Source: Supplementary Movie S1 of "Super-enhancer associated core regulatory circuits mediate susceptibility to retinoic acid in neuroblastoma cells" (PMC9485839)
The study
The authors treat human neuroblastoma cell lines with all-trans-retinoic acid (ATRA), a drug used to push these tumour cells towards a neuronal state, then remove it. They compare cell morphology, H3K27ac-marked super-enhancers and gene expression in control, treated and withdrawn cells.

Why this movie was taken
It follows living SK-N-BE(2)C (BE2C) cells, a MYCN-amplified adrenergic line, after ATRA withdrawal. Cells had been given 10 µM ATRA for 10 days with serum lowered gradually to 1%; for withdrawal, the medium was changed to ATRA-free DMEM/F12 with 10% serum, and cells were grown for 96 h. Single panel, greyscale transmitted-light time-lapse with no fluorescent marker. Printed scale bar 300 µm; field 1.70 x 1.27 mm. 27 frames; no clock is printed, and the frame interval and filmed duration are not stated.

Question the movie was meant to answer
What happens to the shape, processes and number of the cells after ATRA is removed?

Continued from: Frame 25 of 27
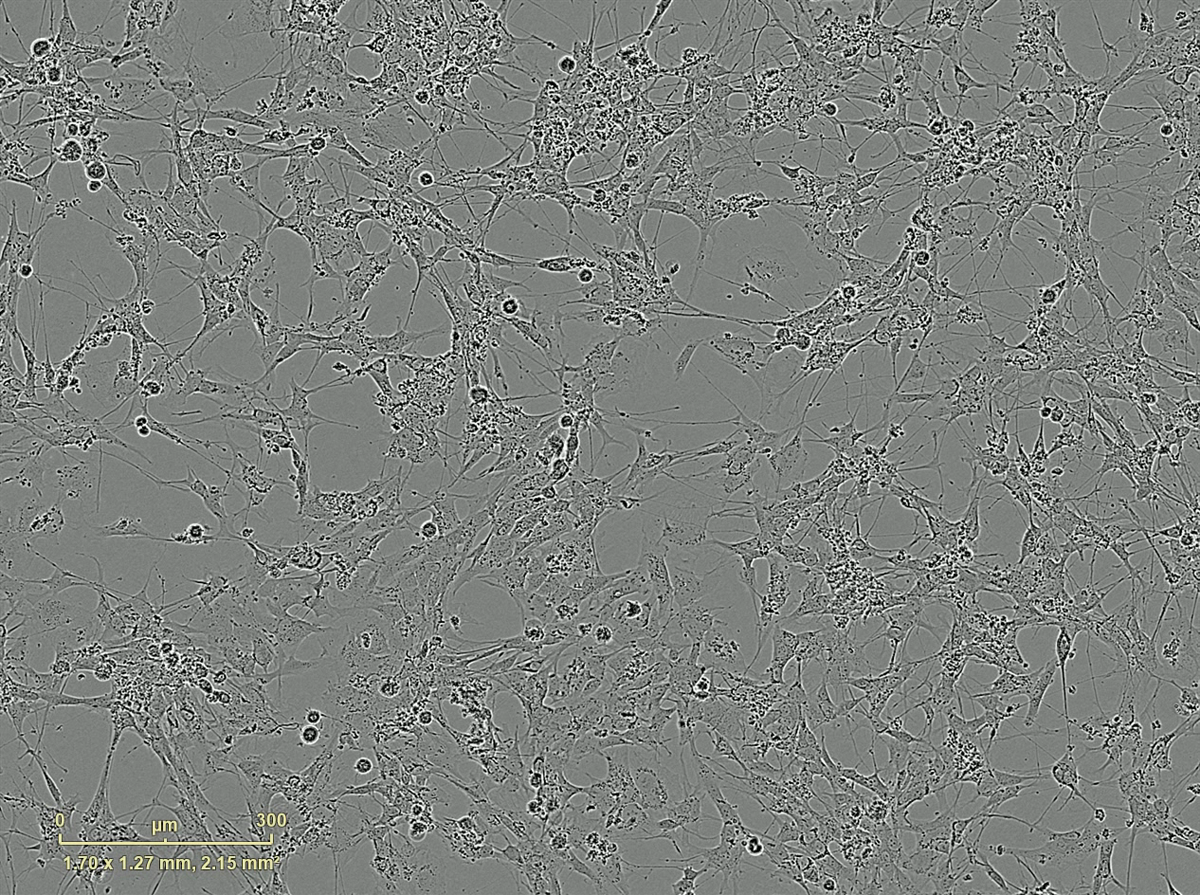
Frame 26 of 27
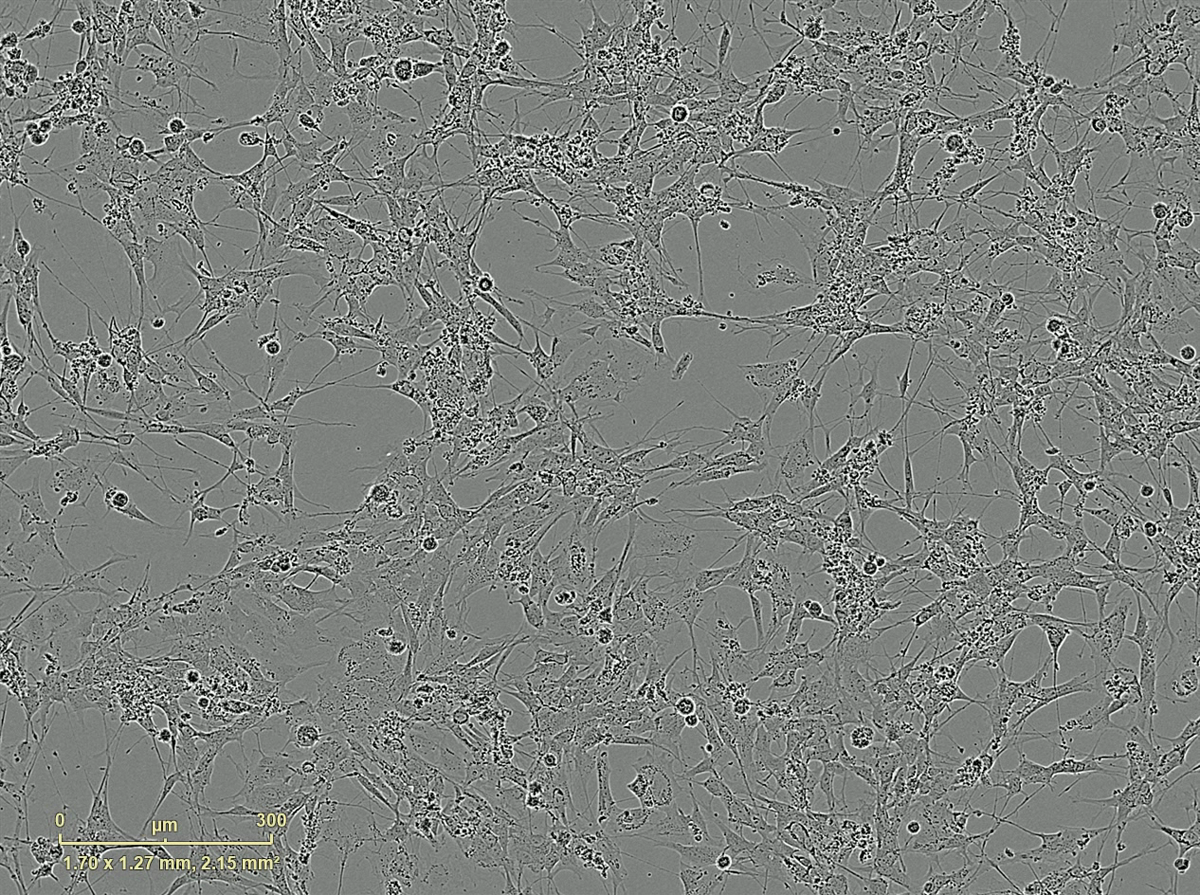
The cells keep pulling into bands, and the layer rearranges with no clear net gain in cover. Between the upper clumps and the central group, a cell-free space has become a rounded hole roughly 110 by 150 µm, bordered by a smooth, concave strand that suggests actomyosin tension. The two dense centre-left groups have drawn together, widening the gap beside them. Below the central opening, the short column bearing several spheres is gone; a thin, broad cell now spreads nearby and parallel spindle cells form its lower rim. The spheres may have respread after mitosis or detached.

In the right-hand opening, a broad cell extension has condensed into a straight process about 120 µm long, so retraction of cytoplasm can leave a neurite-like thread without new outgrowth.

The touching pairs noted before are not recognisable, while another lies lower in the central sheet, so rounding turns over but division remains inferred. One sphere still sits at the end of a spindle cell; if it is the same cell, death or delayed mitosis is possible. Long processes persist.

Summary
These neuroblastoma cells balance cell-cell adhesion and actomyosin tension against substrate spreading and process growth. Times are frame numbers because no interval is given; frame 27 repeats frame 26. In frames 1-6 the cells formed dense clumps joined by cables, repeatedly breaking and remaking links, and covered area fell from about 57% to 46%. The clumps flattened abruptly at frame 7, together with the first large field jump, so medium exchange or washing may have triggered it. Over frames 7-11, in one nearly stationary field, cover rose from about 44% to 66% as cells left the clumps and extended many long, curved or branched processes. Renewed integrin adhesion and microtubule-supported outgrowth are likely, but unseen here. Low, spindle-shaped and broad cells then filled the interior, reaching about 77% by frame 22 and 86% by frames 24-26, partly in a newly seen region. Large smooth spheres came in a wave at frames 14-15, receded, and became commonest in frames 23-26. Division, emigration and respreading could all have supplied this cover. In other work, losing ATRA releases RAR/RXR-dependent restraint on proliferation, while serum supplies growth factors; the movie cannot separate these causes.

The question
The movie answers this partly. For shape, the cells changed from clumped to flatter, spread and spindle-shaped (compare frames 1-5 with 12 and 26). Their processes did not disappear: they became more numerous by frames 11-12 and persisted in frames 18 and 26. The authors' caption for Movie S1 likewise says BE2C cells maintain the differentiated phenotype. In their SH-SY5Y movie, cells instead spread into a nearly continuous sheet of flat, short-process cells (about 62% to 94% cover in frames 3-9), so retention of long processes is not inevitable after withdrawal. For number, the cells cover more substrate and probably increased, and more spheres and some touching pairs from frames 13-26 suggest division. Several pairs appeared for only one frame with flat cells before and after, and frames 15-18 show a lone sphere, then two rounded bodies, then two flat side-by-side cells. However, no complete division was traceable, the field moved by hundreds of micrometres, and clumps hid cells early on. Without untreated and continued-ATRA controls, neither memory nor growth can be assigned to withdrawal itself.

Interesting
1. The cells spread and extended processes together between frames 7 and 11, although serum-type lysophospholipids such as LPA retract neurites in other cells (PC12, PMC3164175). Substrate adhesion may permit outgrowth, or ATRA-induced genes may persist. I am confident of the change, but not its cause. Field jumps recur six frames apart (at frames 6, 12, 18 and 24, with an extra one at 7); if they mark daily handling, the interval would be about 4 hours, which would fit the stated 96 h, but this is a guess. Test by varying ATRA and serum separately, with βIII-tubulin staining.

2. Gaps on the two flanks of the central strand changed in opposite directions: one shrank through frames 18-22, reopened slightly at 23 and closed by 24, while the other opened to a maximum at 23 and then shrank. The strand may transfer tension from one side to the other, so contractility limits spreading even in a crowded layer. Confidence is moderate. Test with LifeAct imaging, traction-force microscopy and ROCK or myosin II inhibition at short, known intervals.

3. Some spheres sat on processes (frames 12-14 and 23-26), and some apparently persisted. Cells might divide while retaining a neurite, or be arrested or dying. Confidence is low. Test with H2B and membrane reporters, a FUCCI cell-cycle reporter and a caspase-3/7 dye, tracking each sphere to its outcome.

